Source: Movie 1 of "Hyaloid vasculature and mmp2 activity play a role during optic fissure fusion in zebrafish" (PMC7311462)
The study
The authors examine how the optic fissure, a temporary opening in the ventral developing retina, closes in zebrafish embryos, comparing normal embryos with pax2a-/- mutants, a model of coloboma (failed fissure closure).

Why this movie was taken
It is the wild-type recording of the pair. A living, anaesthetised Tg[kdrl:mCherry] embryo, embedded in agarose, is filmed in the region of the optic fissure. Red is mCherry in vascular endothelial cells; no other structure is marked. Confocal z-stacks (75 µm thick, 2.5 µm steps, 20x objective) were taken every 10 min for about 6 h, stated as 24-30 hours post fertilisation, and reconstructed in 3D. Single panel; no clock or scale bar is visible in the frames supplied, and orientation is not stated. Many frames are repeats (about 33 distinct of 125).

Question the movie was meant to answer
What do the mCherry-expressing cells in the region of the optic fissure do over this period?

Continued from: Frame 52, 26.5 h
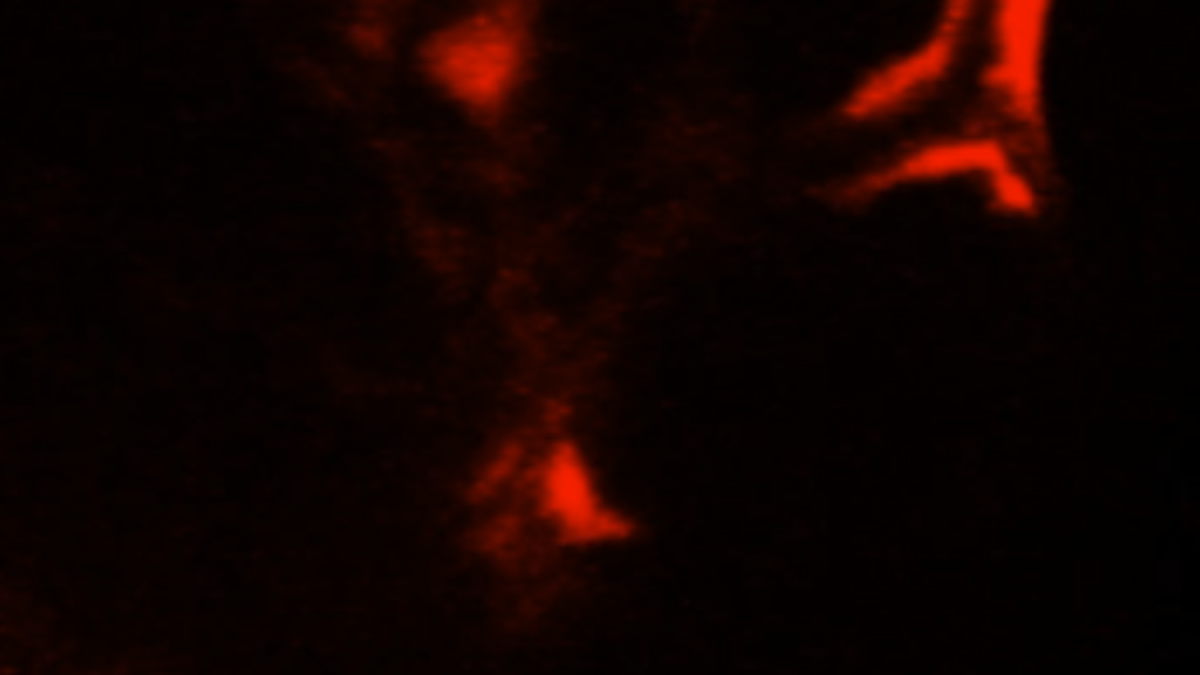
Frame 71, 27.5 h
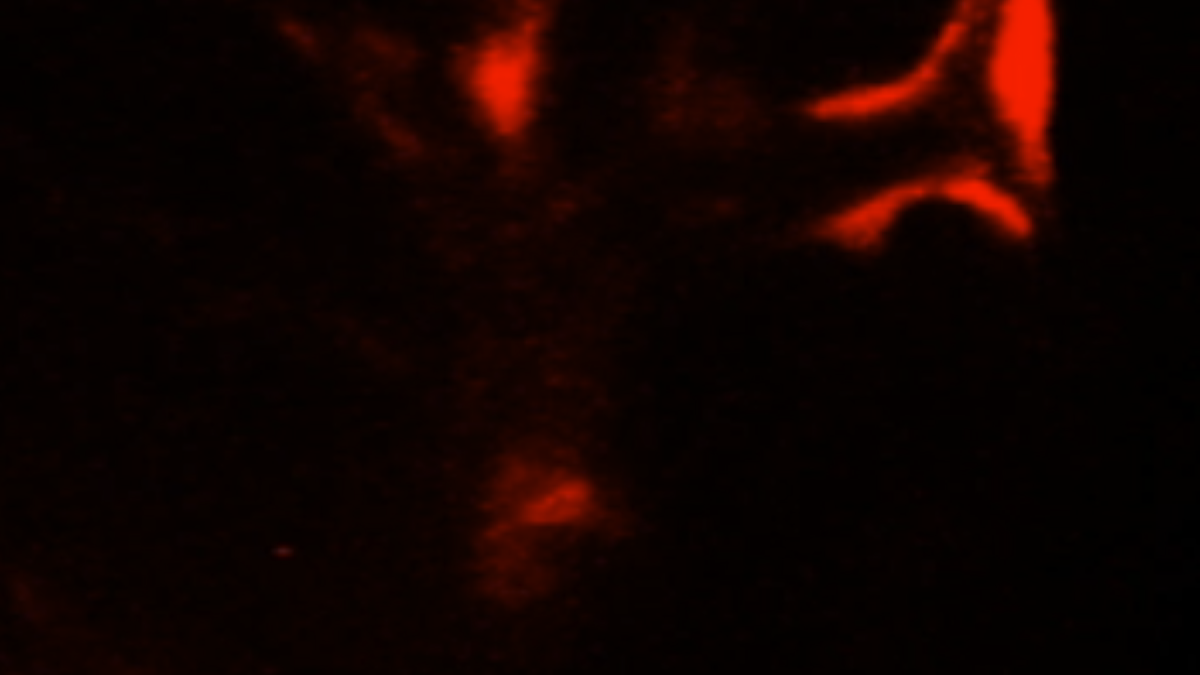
The endothelial cells at the base are now losing their compact form, leaving little bright mCherry along the presumed fissure. The triangular cell first merged with its dim neighbours into an arch around a darker centre, then shrank to a short, weak bar within haze. Its outward foot has almost gone, so my suggestion of a lasting anchorage now looks doubtful. These cells may be flattening, moving deeper or leaving; since the far body and distant vessel remain bright, general bleaching is unlikely. A small spot between base and far body came and went, too briefly to show a cell travelling along the fissure.

The far body narrowed and brightened, keeping its taper toward the base. Both it and the distant vessel shifted slightly baseward, which suggests some drift. Drift alone does not explain the vessel's lower strand bending into a smooth arch, so its cells are probably remodelling too. The two strands still flank a dark space, compatible with a lumen's walls but equally with two separate branches.

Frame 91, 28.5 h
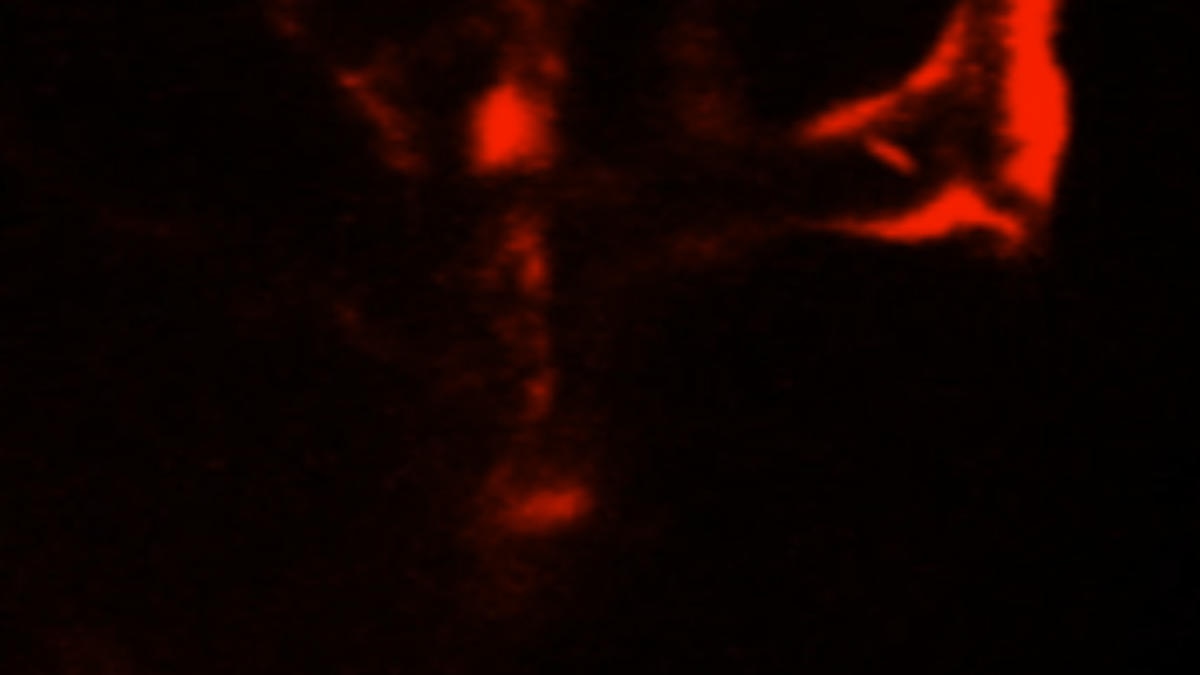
The endothelial cells along the presumed fissure now form a slender, beaded strand running from just short of the far body almost to the base. Only haze and a small spot lay there in the preceding image. My 27.5 h suggestion that cells might be leaving therefore looks less likely, since thin processes may have persisted below visibility. Cells could be stretching along the fissure to reconnect the file, with the beads marking thicker cytoplasm. A fragmenting connection or a depth change remains possible, particularly because a neighbouring dim strand also sharpened.

The far body shifted farther toward the base and lost its taper for a blunter edge, while the basal bar became compact and stayed in place.

The distant vessel's lower strand first rose to a peak, then flattened and tapered toward a faint streak pointing at the cord, consistent with endothelial extension. A short rod newly seen between its two strands may be a bridging process, but one appearance cannot establish that.

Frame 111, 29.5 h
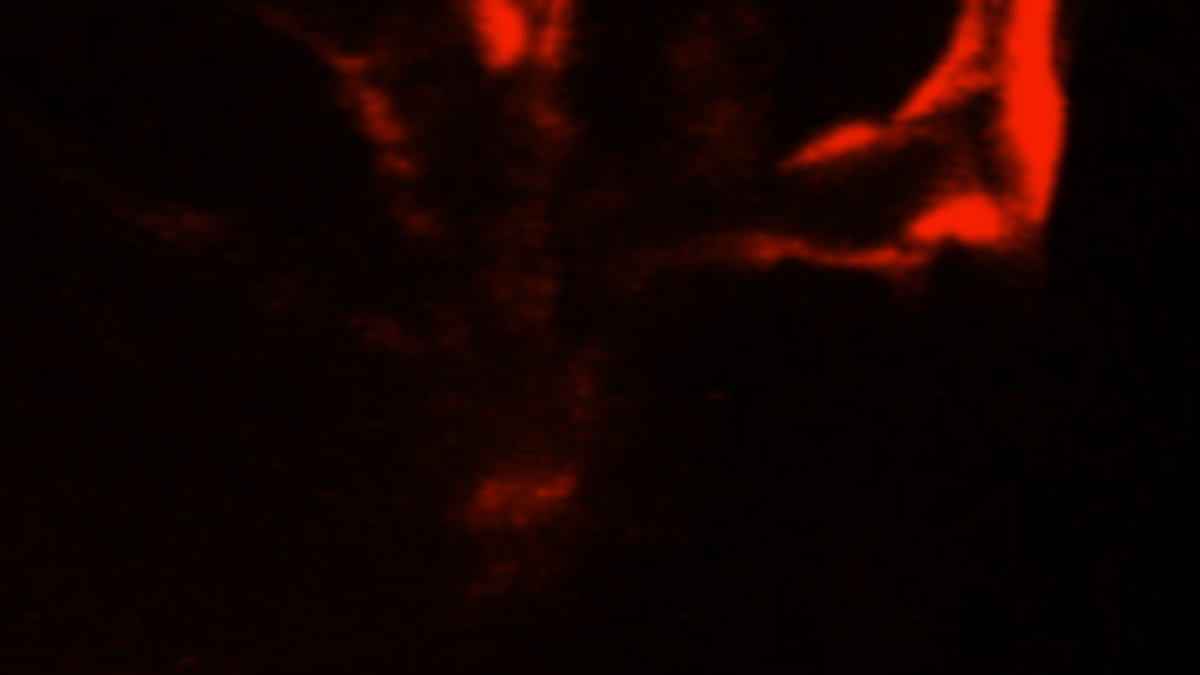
The endothelial cells are thinning out further between the base and the far body, while the vessels to either side extend. The beaded strand blurred into a wider, dimmer column and is now a faint haze, so my 28.5 h idea that it was reconnecting the file looks wrong. The far body moved steadily away from the base, revealing a second arm beside it, and now partly leaves the field. Because the basal bar held position while fading, drift alone cannot explain this. Cells may be moving deeper into the eye or flattening, though depth loss is possible; the bright neighbours again argue against general bleaching.

The distant vessel's lower strand has lengthened toward the cord along the earlier faint streak. A local swelling now sits partway along it, as if cytoplasm had filled a leading process. The short rod disappeared, so bridging is unsupported. The dim strand on the cord's other side also brightened and lengthened, suggesting vessel growth around the fissure, but no connection across it is visible.

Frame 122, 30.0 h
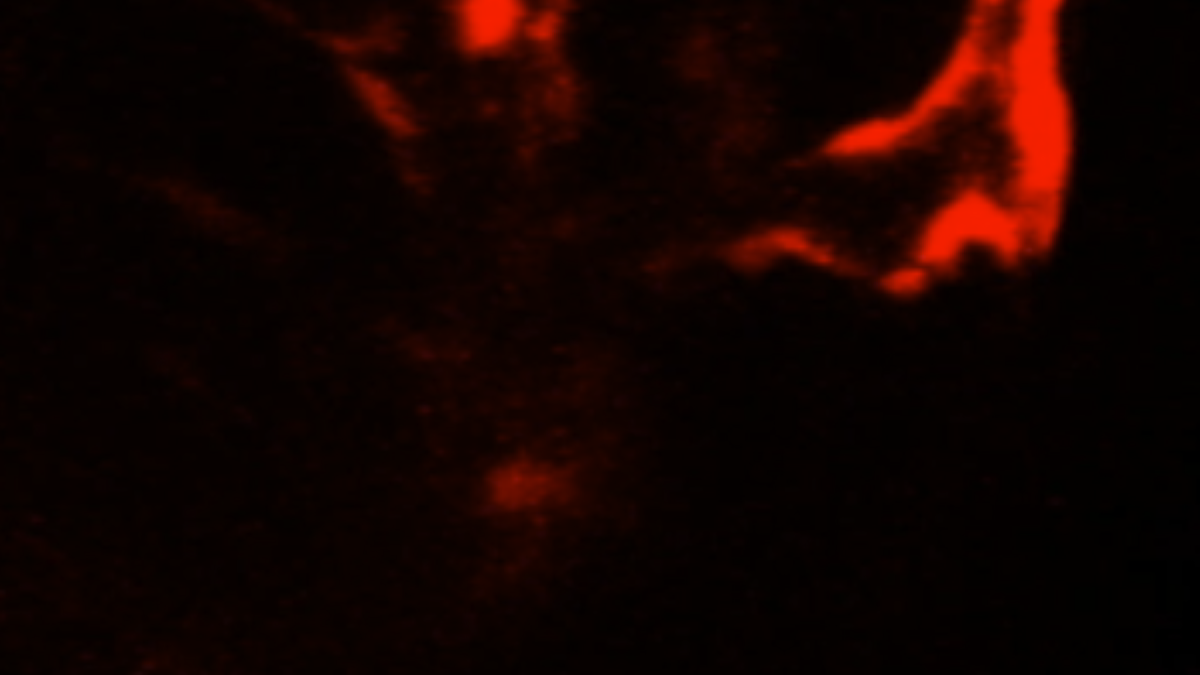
The endothelial cells of the distant vessel are redistributing their cytoplasm along its two side strands rather than clearly extending them. In the upper strand, the two spindle-shaped parts have merged into one smooth process with a blunt front, and only a faint thread now marks its former tip. This fits a leading cell drawing back toward its neighbour. In the lower strand, the bright body has bent into an arch, with a compact knot beside it and a thinner stretch beyond. Its leading swelling and faint tip lie about where they were, so the growth I described at 29.5 h has slowed or paused. The strands changed shape differently, so drift alone cannot explain this.

Along the presumed fissure, the haze is fainter and the basal bar has drawn in to a compact spot without dimming further, so the continuous cord of 24 h has not re-formed. Its cells may have moved on, deepened or flattened. The strand on the cord's other side keeps its length and brightness but lies farther from the base, as the far body also does. It was probably carried along, so it neither grew nor withdrew clearly in this step.

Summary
In the embryonic zebrafish eye, endothelial cells normally enter through the ventral optic fissure and build hyaloid vessels behind the lens. Here kdrl:mCherry marks only endothelium, so the fissure's position is inferred. Although listed as wild type, this recording is second in the paper's file order, so it is probably the pax2a-/- embryo. At 24.0 h the cells form a thick, continuous cord with two dim arms, one of which briefly links to a distant vessel by about 24.7 h. Between 24.2 and 25.0 h they extend and withdraw processes, and a gap at 24.5 h closes by 24.8 h. By 25.7 h they lie as a staggered file of compact bodies linked by dim stretches. Neighbours briefly draw together at 26.0 h, then the middle of the file fades by 26.5 h and the base by 27.5 h. A beaded strand appears at 28.5 h but does not last. By 30.0 h a weak basal spot, haze and a bright far body remain. Meanwhile the distant vessel brightens and develops two side strands. The lower one lengthens toward the cord by 29.5 h, then pauses. Neither fissure fusion nor blood flow can be seen.

Late times are uncertain. Only 22 distinct images exist; the later ones are held about three times longer yet differ no more from one to the next. If each is one ten-minute stack, the film covers about 3.5 h rather than 6 h.

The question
The movie answers partly. Endothelial cells occupy the presumed fissure as a cord at 24.0–24.8 h, rearrange into a file of bodies (25.5–25.7 h), and become sparse there by 27.5–30.0 h, while neighbouring vessels remain bright and remodel. Signal in the middle and basal cord falls by almost 90%. In the companion recording, probably the wild type, the base also dims, but bright cells still occupy about half the cord's length at the end, against about a tenth here. If the file order holds, a normal-looking start followed by poor maintenance of the fissure vessel would fit a pax2a-/- defect, but this is one embryo of each kind at unknown matched gain and depth.

Net inward migration is not shown: no cell can be followed from base to far body, some bodies shift baseward or stay put, the far body moves back and forth, and it gains no brightness when the middle fades at 26.5 h. Flattening or depth loss could also explain the dimming. Without labelled fissure margins, the movie cannot show whether these cells influence closure. In other work, loss of early hyaloid vessels delays but does not prevent basement-membrane removal (PMC7215994).

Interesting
First, the cord gives way to separate bodies joined by dim stretches (25.5–25.7 h), then fades. Cells may travel as a loosely connected file whose contacts fail to hold. Confidence is moderate for the rearrangement and low for failing contacts. Nuclear and membrane endothelial reporters in genotyped siblings, imaged every one to two minutes, would test this.

Second, one basal-side cell stays nearly in place from 25.5 to 26.5 h while its neighbours change, keeping an outward process from 25.7 h. It may briefly grip the matrix or fissure margin, although the process is almost gone by 27.5 h. Confidence is low to moderate. Photoconverting that cell with labelled laminin and actin would show its contacts and fate.

Third, the lateral vessel brightens and lengthens side strands as the cord fades. In the companion movie a similarly placed vessel also brightens while the cord persists, which favours growth on its own schedule. It may be the primordial midbrain channel, which sends trails of endothelial cells toward the fissure at 20–23 h (PMC4406013); the arm joining it to the cord early on would fit. Confidence is moderate for remodelling, low for identity. A retinal marker, deeper stacks and photoconversion of this vessel would test whether its cells supply the fissure.

